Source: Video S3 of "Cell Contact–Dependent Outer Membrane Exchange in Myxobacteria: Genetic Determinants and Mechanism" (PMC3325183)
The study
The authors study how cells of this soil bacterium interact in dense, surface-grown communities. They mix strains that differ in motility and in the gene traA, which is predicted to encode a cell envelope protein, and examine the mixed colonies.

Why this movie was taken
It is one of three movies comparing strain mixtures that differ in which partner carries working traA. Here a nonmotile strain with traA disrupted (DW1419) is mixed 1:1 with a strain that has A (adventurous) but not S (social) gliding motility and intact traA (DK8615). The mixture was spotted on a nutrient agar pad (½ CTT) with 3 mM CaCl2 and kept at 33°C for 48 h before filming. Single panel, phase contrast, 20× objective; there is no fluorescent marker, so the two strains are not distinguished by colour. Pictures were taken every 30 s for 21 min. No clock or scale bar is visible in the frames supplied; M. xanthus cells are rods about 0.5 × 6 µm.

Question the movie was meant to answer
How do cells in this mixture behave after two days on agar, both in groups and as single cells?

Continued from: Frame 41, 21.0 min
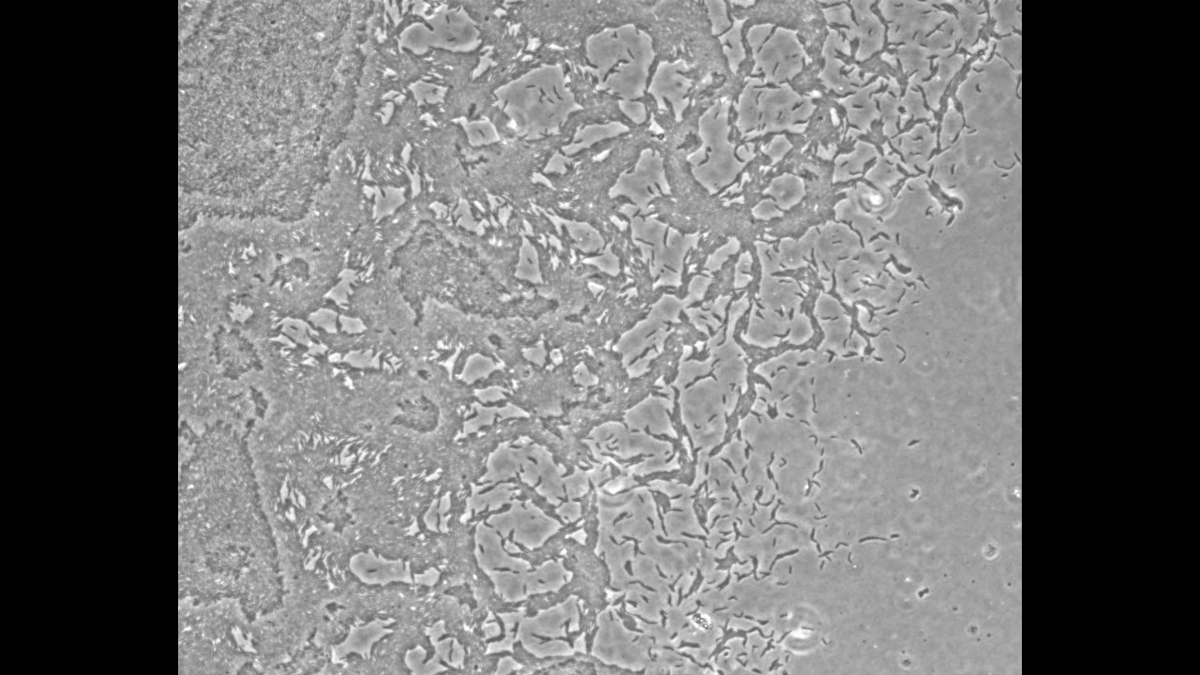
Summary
The motile partner, DK8615, glides by the A system, in which motors in each cell push against the substrate, and needs no pili. DW1419 has no gliding system, so its cells move only if pushed. In this two-day colony, cells constantly rebuilt a network of streams and bare pockets. Growth is too slow to explain this, so gliding, presumably by DK8615, is the likely cause. Cells bridged the crescent gap by about 4.2 min and held that bridge to the end, while other strands loosened or dissolved by 7.9 min. They merged mid-network pockets by 17.3 min and cut one mid-sheet pocket in two by 19.4 min. In the inner sheet, dark spots grew into patches and rings, probably new cell layers. The front gained very little: one flare joined cells just beyond its tip by 9 min and thickened, and that tip group had separated from the stream behind it by 21.0 min.

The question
Groups clearly remain active: the 0.0, 5.2, 13.1 and 18.4 min frames show streams and pockets remade throughout the edge. Single cells are mixed. Most isolated rods that could be tracked moved less than 1 µm in 2.6 min, but roughly one in ten moved more than 3 µm, probably an underestimate because fast rods are harder to follow. One rod left a flare and glided about 19 µm over open agar at 1.8 µm per minute. The farthest rods mostly stayed put to 21.0 min. This fits DK8615 staying motile beside a partner lacking TraA, with many still rods perhaps DW1419, though unlabelled strains prevent assigning movers. The companion movies support the reading: where both partners have traA, the cell groups hold their shapes and only some single rods move, whereas with traA disrupted in the motile partner the edge is remodelled much as here. The first of these fields is sparser, so the comparison is not exact. In later work, a nonmotile strain with matching traA blocked swarming, while one lacking traA did not (PMC3820747).

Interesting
1. *New layers.* Small dark spots in the inner sheet at 5.2 min become larger patches by 13.1 min, some ring-like by 18.4 min. Cells are probably climbing onto neighbours; in other work, layers start where cell alignment is disrupted (PMC11754464). I am fairly confident the patches grow, less so of the cause. Test: height mapping with cell-orientation tracking.

2. *Slits in the sheet.* The bare area in slits and small pockets of the inner sheet rises by about a sixth between 13.1 and 21.0 min with little change of focus. Earlier swings, at 10.5 and 13.1 min, are mostly focus drift and its correction. Cells moving into upper layers or streams may thin the sheet, but the link is a guess. Test: count cells per layer over time with a sparse fluorescent label.

3. *A stable framework.* Several large pockets and trunks keep their positions for 21 min while nearby strands turn over. Slime trails may guide cells along established routes, or immobile DW1419 cells may line them. Persistence is clear; the mechanism is open. Test: label slime and each strain, then track cells along the walls.

